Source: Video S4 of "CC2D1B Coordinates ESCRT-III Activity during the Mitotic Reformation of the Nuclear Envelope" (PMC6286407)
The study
The authors ask whether CC2D1B, a protein that binds components of the ESCRT-III membrane-remodelling machinery, has a role in rebuilding the nuclear envelope after mitosis. They use tagged proteins, gene deletion, siRNA and live imaging in cultured cells.

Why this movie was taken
It is part of the description of where CC2D1B is in living, dividing cells. The cells are HCT116 in which the CC2D1B gene was deleted by CRISPR/Cas9 and which stably express GFP-CC2D1B (green) in its place, together with mCherry-tubulin (red to orange), which labels microtubules, including those of the spindle. No siRNA treatment is stated for this movie. Single panel, two colours merged; spinning disk confocal time-lapse with a 100x objective, one image every 15 s. No clock or scale bar is visible in the first and last frames.

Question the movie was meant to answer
Where is GFP-CC2D1B relative to the microtubules as the cell divides, and does its distribution change over time?

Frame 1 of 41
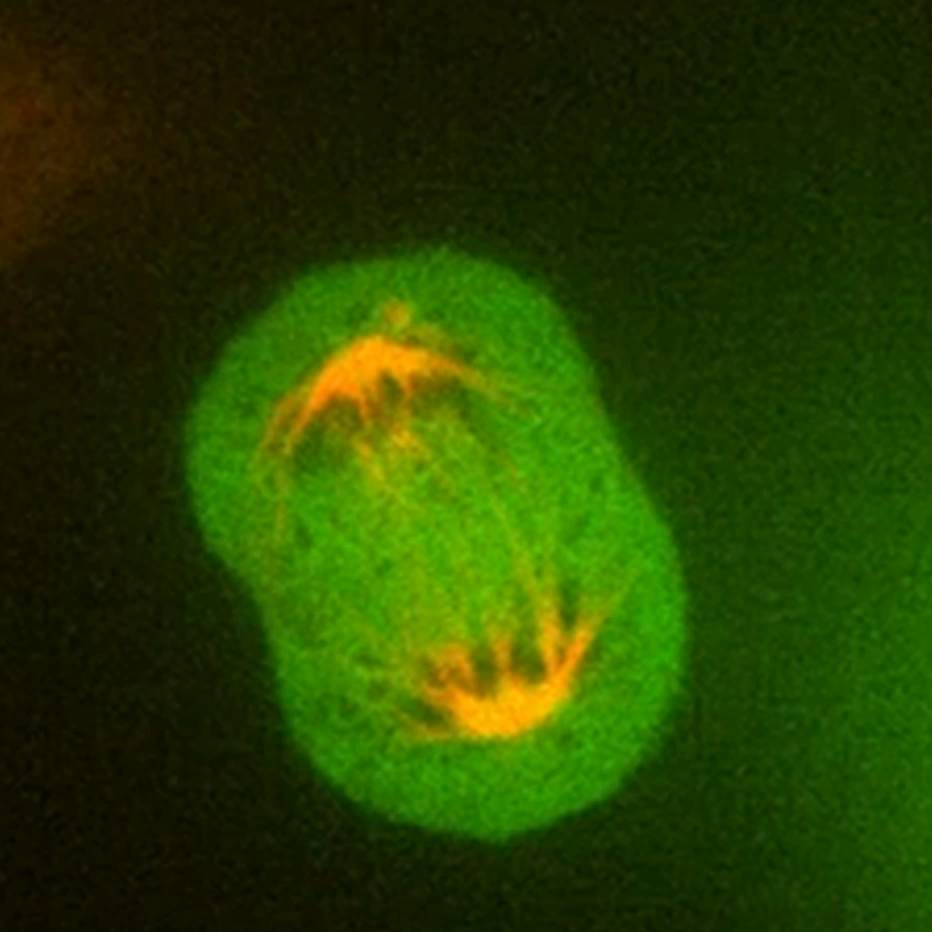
This HCT116 cell is in mid-to-late anaphase, minutes from having to enclose its two chromosome sets in new nuclear envelopes. Its microtubules are gathered into two well-separated polar caps, with short bundles, probably kinetochore fibres, reaching inward from each. Thinner microtubules cross the midzone between them, and the cortex is already indenting at the equator, more clearly on one side, so the furrow is starting. Chromatin is unlabelled, but the dark patches between the fibre tips, just inside each pole, are probably chromosomes excluding GFP-CC2D1B.

In human cells generally, ER-derived membrane spreads over the chromosome discs in late anaphase. Gaps remain where spindle microtubules still run into the chromatin; ESCRT-III polymers assemble at this core region, and recruit spastin to remove the microtubules (PMC12607486). CHMP7 can nevertheless assemble at the envelope without microtubules (PMC8324300). CC2D1B binds ESCRT-III subunits, so it could act at these gaps, and the movie asks whether and when it gathers there. The tagged protein replaces the deleted endogenous one, so the signal comes from the cell's only CC2D1B.

At this point GFP-CC2D1B fills the cytoplasm and is about 20% brighter between the chromosome sets than beyond the poles, probably because organelles are scarce there. It forms no clear rim or foci at the chromosomes and shows no convincing enrichment on spindle fibres. It looks like a soluble pool not yet recruited to forming envelope.

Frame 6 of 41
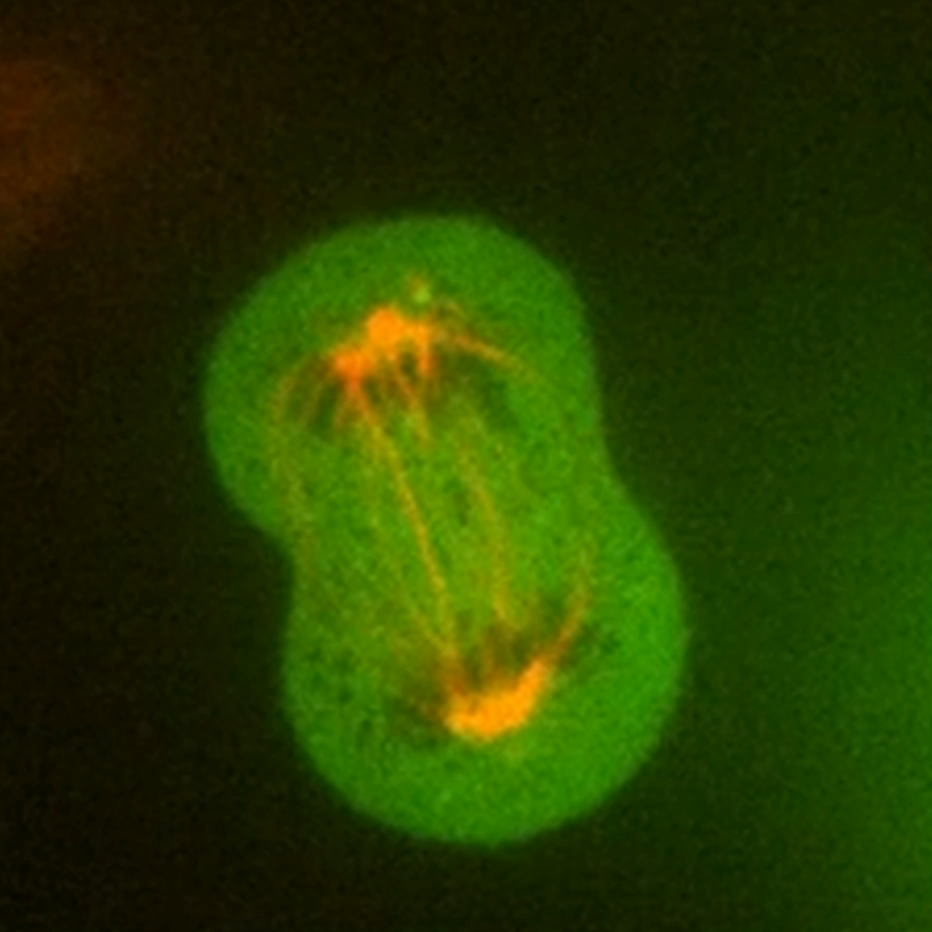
The cell is moving through late anaphase into cytokinesis, pushing its poles apart while the contractile ring cuts inward. Over about 75 s the furrow deepens and now indents both sides. The poles separate only slightly further, consistent with the last part of anaphase B. Spindle microtubules are being reorganised: the broad arc at one pole shrinks into compact clumps with short fibres, and a few distinct bundles now cross the midzone. Probably falling Cdk1 activity lets crosslinkers such as PRC1 bundle antiparallel microtubules while kinetochore fibres shorten, though a small focus shift could contribute.

GFP-CC2D1B remains diffuse and still excluded from the presumed chromatin, with no rim or foci where fibres reach it, so any recruitment to the envelope has not visibly begun. A small GFP-CC2D1B spot persists beside a tubulin-positive dot on the outer side of one pole. It may be centrosomal or vesicular, but its position away from the chromatin argues against envelope sealing.

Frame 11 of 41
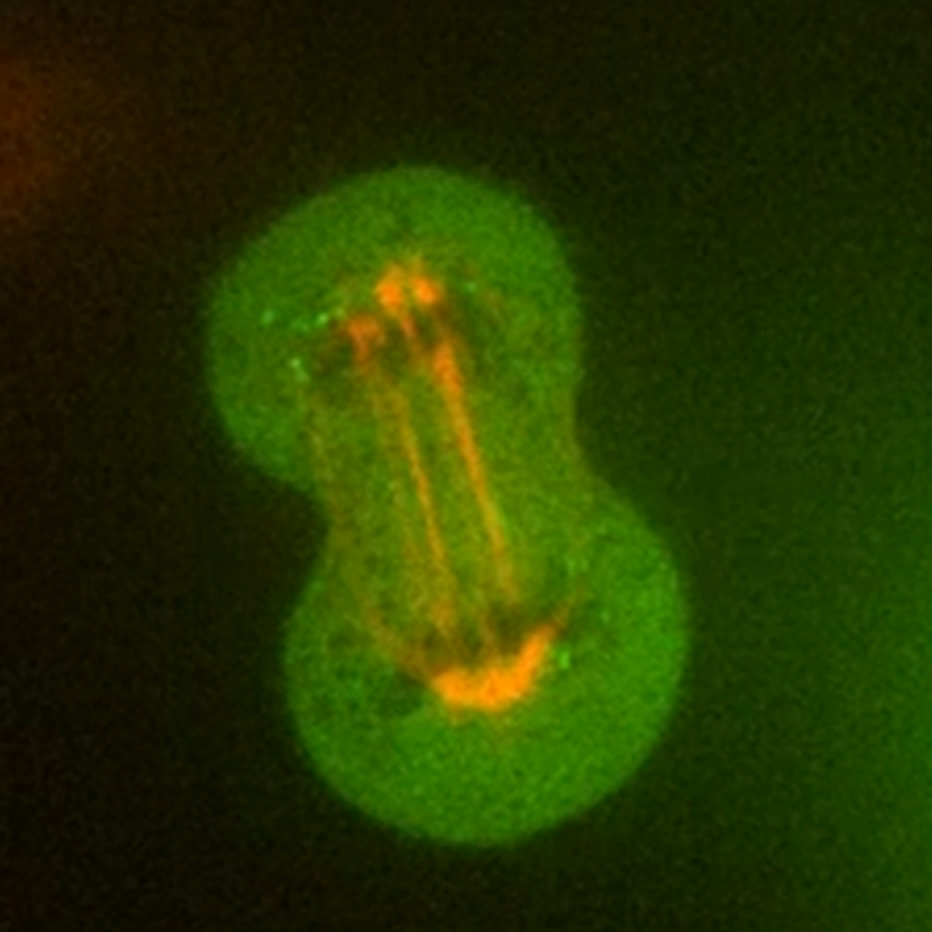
CC2D1B is starting to leave its soluble pool and assemble into discrete foci, the first visible change in its distribution. Small bright GFP-CC2D1B puncta appear beside the microtubule cap of one daughter, then over about 30 to 45 s at both sides of that pole and around the other. Most sit at the lateral margins of the presumed chromatin rather than on the thick central fibres. Envelope in other human cells grows inward from such margins, so CC2D1B may be gathering on early membrane there. However, some foci trail into the cytoplasm toward the cortex, so ER-associated or endosomal clusters remain possible, and there is still no continuous rim. The earlier spot outside one pole is no longer distinct.

The furrow keeps narrowing while the poles separate only slightly. The midzone microtubules consolidate into two prominent bundles, and one polar cap breaks into separate clumps with dark, probably chromosomal, gaps between them. Microtubules thus still reach the chromatin, so sealing is probably incomplete.

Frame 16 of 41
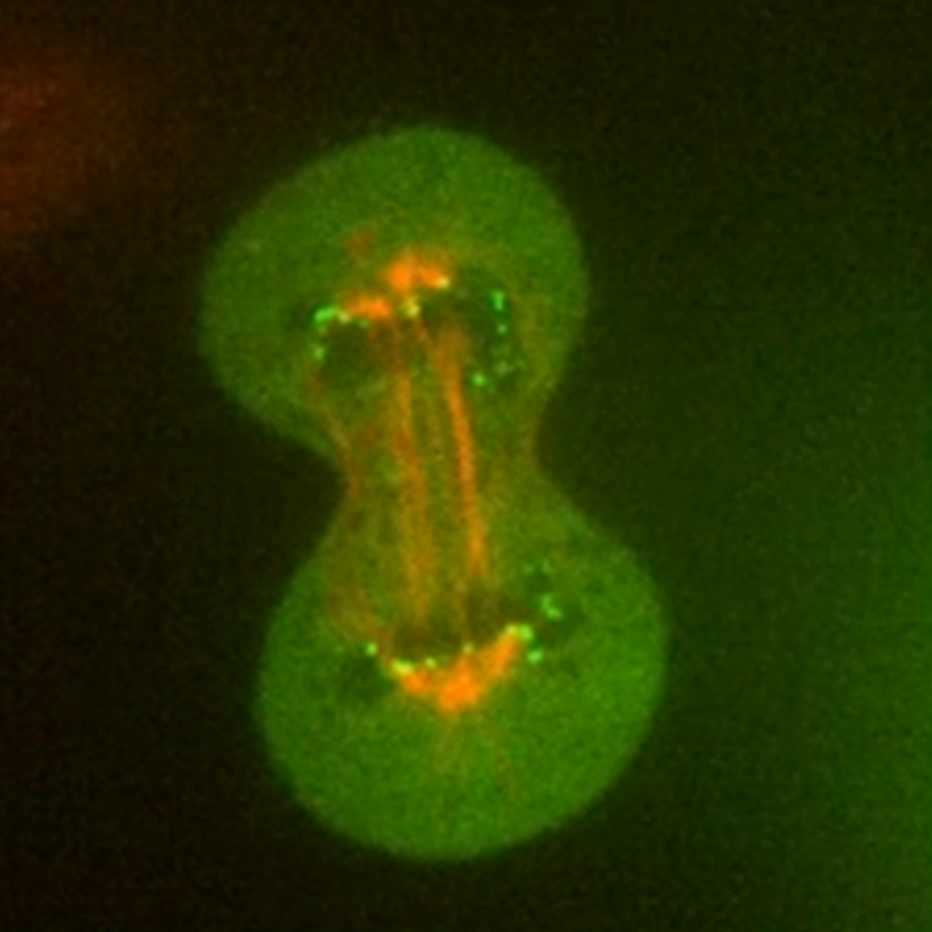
CC2D1B is now concentrating on the surface of the presumed chromatin, in a pattern that fits forming nuclear envelope. Its foci brighten and multiply in both daughters over about 75 s. They first strengthen at the lateral margins, then appear along the pole-facing side, where the microtubule cap meets the dark chromatin. In one daughter, a broken row now lines that boundary. The scattered foci of the last note have given way to chromatin-outlining ones, weakening the endosomal alternative, although membrane and ESCRT-III are not labelled here.

CC2D1B still forms separate dots rather than a smooth rim, and few lie on the midzone-facing side. It is probably binding local sites, such as membrane edges or gaps around microtubules, as envelope spreads inward from the margins. The polar caps and midzone bundles persist, so microtubule clearance is not finished.

The contractile ring keeps narrowing the furrow, bringing the outer midzone microtubules closer together.

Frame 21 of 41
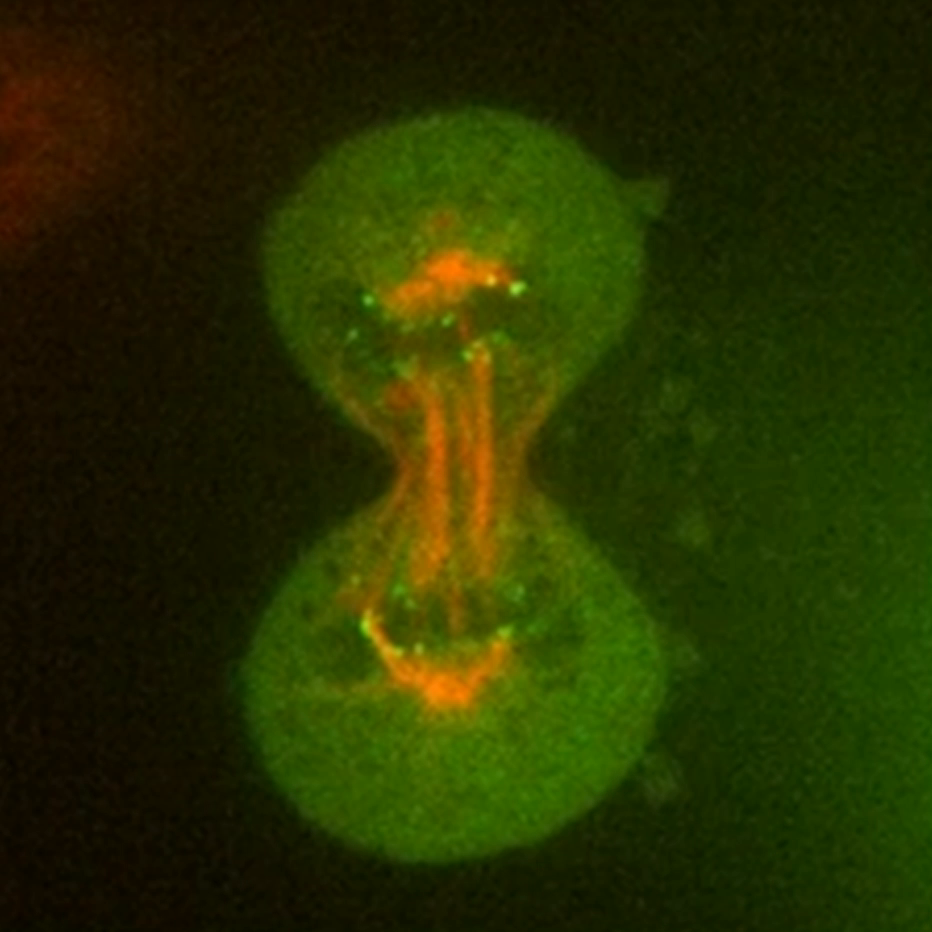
CC2D1B is extending from the margins of the presumed chromatin to its midzone-facing side, probably as the envelope closes over the last surface reached by the central spindle. In both daughters the lateral foci thin out on one side within about 30 to 45 s, while new dots appear facing the midzone. The opposite margin of one daughter behaves differently: its brightest CC2D1B cluster stays there throughout, at the tip of a microtubule arm that runs from the polar cap along the chromatin. Sites therefore turn over at different speeds, and one that still meets microtubules may be slower to resolve, though foci may also leave the optical section.

A second link to microtubules is in the other daughter. A thick midzone bundle that ran through the chromatin toward the pole now stops at its inner face, with a thin remnant beyond and CC2D1B dots at the bundle's end. This fits sealing coupled to severing, but depolymerisation or tilt out of focus could also break the bundle, and spastin and ESCRT-III are unlabelled. Polar foci and microtubule caps persist, so clearance is incomplete.

The ring keeps constricting, packing midzone bundles closer together, and small blebs form at the cortex, probably relieving pressure.

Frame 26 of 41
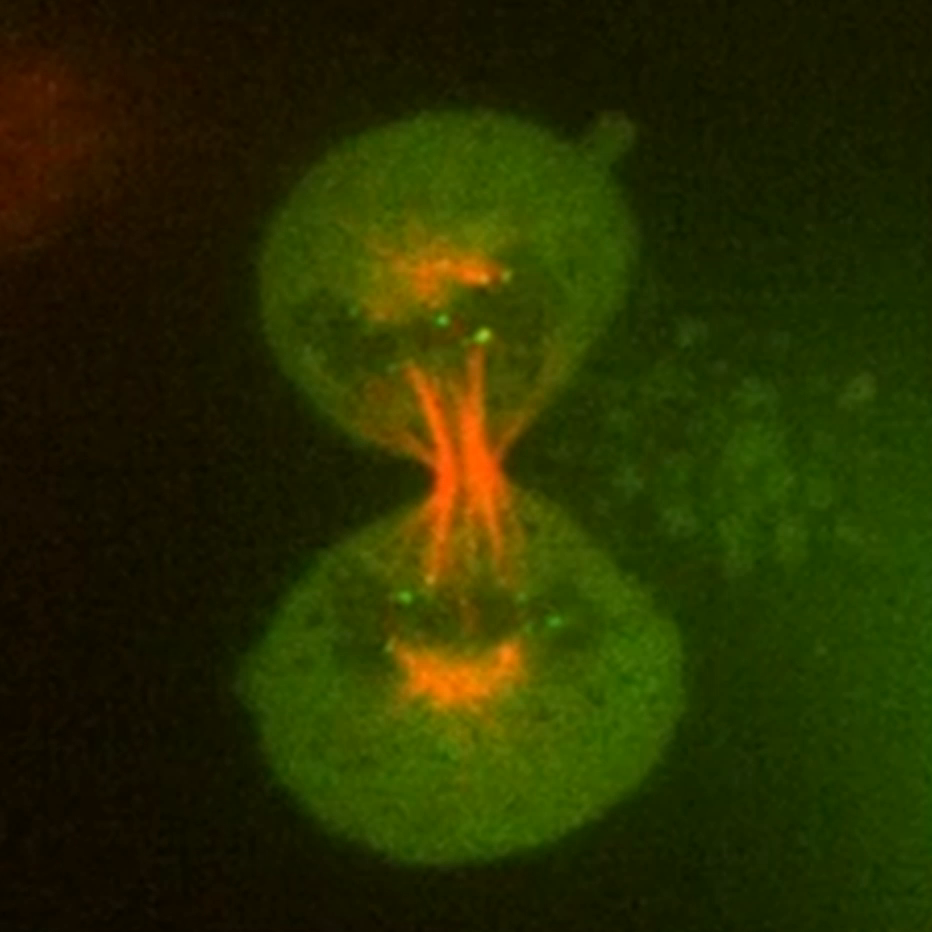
CC2D1B is now leaving most of the sites it occupied, as expected if envelope gaps are being sealed one after another. Its dots stay numerous for about 30 s, at around twenty, then fall to about ten by the end, thinning out at the lateral margins and along the pole-facing boundary in both daughters. The diffuse signal drops only about a tenth over the same time, so bleaching cannot explain most of this loss, though focus could contribute. A few dots remain, mostly facing the midzone or beside the presumed chromatin. One persists throughout at the chromatin-side end of a midzone bundle, drawing out into a short streak before becoming compact. This site probably takes longer to close because a thick bundle was cleared there.

In one daughter, the microtubule arm along the chromatin margin shortens toward the pole as its CC2D1B dots disappear. Severing or depolymerisation could both do this. A few dots also flash for one image in the cytoplasm of this daughter, away from the chromatin, so not every focus marks envelope.

The contractile ring squeezes the midzone into an hourglass, where converging bundles raise the tubulin signal. CC2D1B does not visibly accumulate there, so most of its foci remain tied to chromatin rather than the future midbody.

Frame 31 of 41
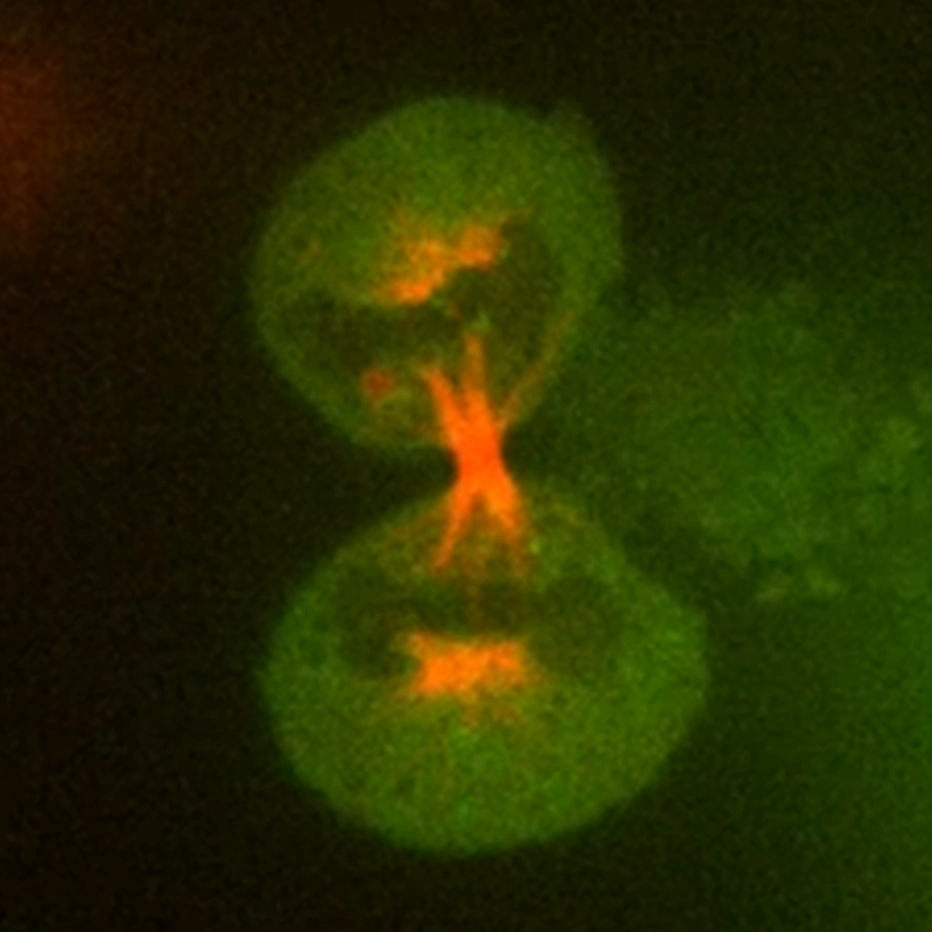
CC2D1B has left most of the chromatin surface and is back to a mostly diffuse cytoplasmic pool. In one daughter most dots fade within about 15 to 30 s, with only faint ones flickering near the chromatin afterwards. In the other, the focus at the tip of the midzone bundle stays bright for about 45 s, halves by 60 s and is barely above background at 75 s. Its late dimming would fit the thick bundle having left one of the last gaps to seal. The diffuse signal falls only slightly meanwhile, by about 6%, so bleaching cannot account for these losses, though movement out of the optical section could contribute.

A bright CC2D1B dot also appears at about 45 s in the cytoplasm behind one polar cap, well away from the chromatin, and is gone 15 s later. Such brief foci are therefore not restricted to envelope; this one may be endosomal.

The presumed nuclei still exclude CC2D1B and look broader, perhaps because they are starting to expand. A thin tubulin trace still crosses one of them, so clearance may be incomplete, or the trace may lie just above or below.

The contractile ring has pressed the separate midzone bundles into one compact stalk, the probable midbody precursor, where CC2D1B still shows no enrichment.

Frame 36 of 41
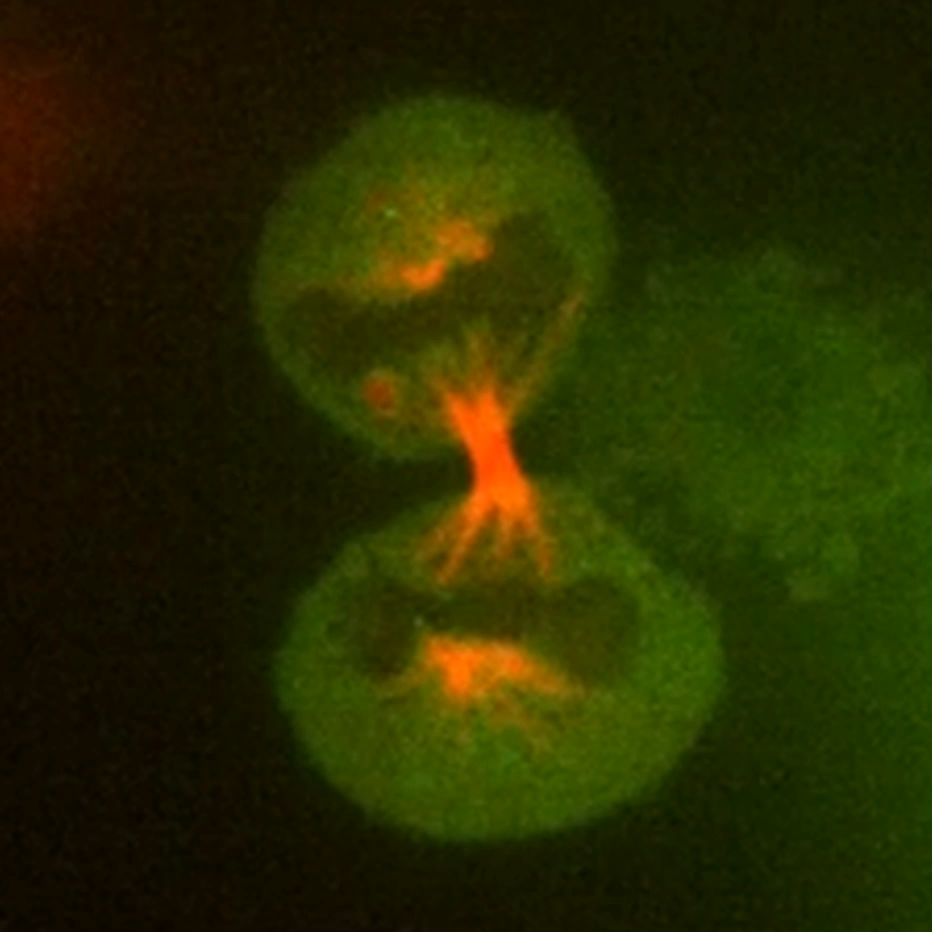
CC2D1B flares again at the site facing the midzone and then switches off, while microtubules withdraw from the presumed chromatin. At the tip of the midzone bundle the focus brightens again within 15 s, is compact at 45 s, and disappears by 60 s. A dynamic assembly persisting or re-forming at a stubborn gap could do this. The midzone microtubules stay equally sharp, which argues against a large focus shift, but the focus itself could have moved in and out of the section. The bundle beneath it then frays and shortens away from the chromatin. In the other daughter, the tubulin trace across the chromatin fades out, so little spindle material still visibly crosses either nucleus. Severing or depolymerisation could account for both.

A faint dot lingers beside one polar cap, so sealing may not be quite finished. A few other dots flash for a single image in the cytoplasm near the polar caps, where they probably have nothing to do with the envelope. The cap with the lingering dot extends arms around the nucleus and into the cytoplasm, probably an early interphase array.

The midzone stalk remains compact, without CC2D1B enrichment.

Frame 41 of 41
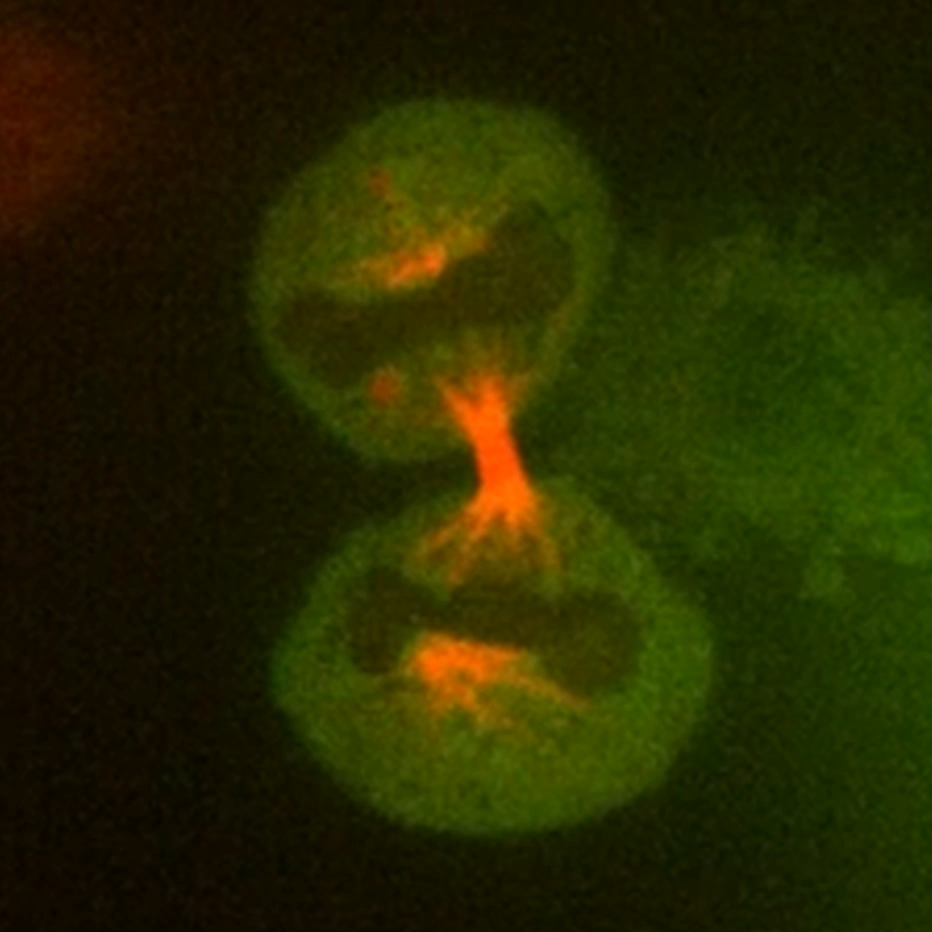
CC2D1B makes one brief assembly at the chromatin and then returns to its diffuse cytoplasmic pool. In one daughter, a faint dot at the tip of a midzone fibre, against the presumed nucleus, brightens at about 45 s and is gone 15 s later. It reaches less than half the contrast of the brightest earlier focus and is no stronger than dots that flashed in the cytoplasm. A small residual gap closing there would fit, though a focus passing through the optical plane or a vesicle could look similar. No distinct foci remain in either daughter at the end.

Across the movie, CC2D1B goes from diffuse to mostly chromatin-associated dots and back over roughly seven to eight minutes, often near microtubule ends but never coating the spindle. That timing fits a transient role in envelope sealing, but closure is not shown directly: the nuclei excluded CC2D1B throughout.

One polar cap thins to about half its area and a lateral midzone fibre dims, probably by depolymerisation, while the other cap keeps its arms around the nucleus. The midzone stalk remains compact and unenriched in CC2D1B; abscission has not occurred.

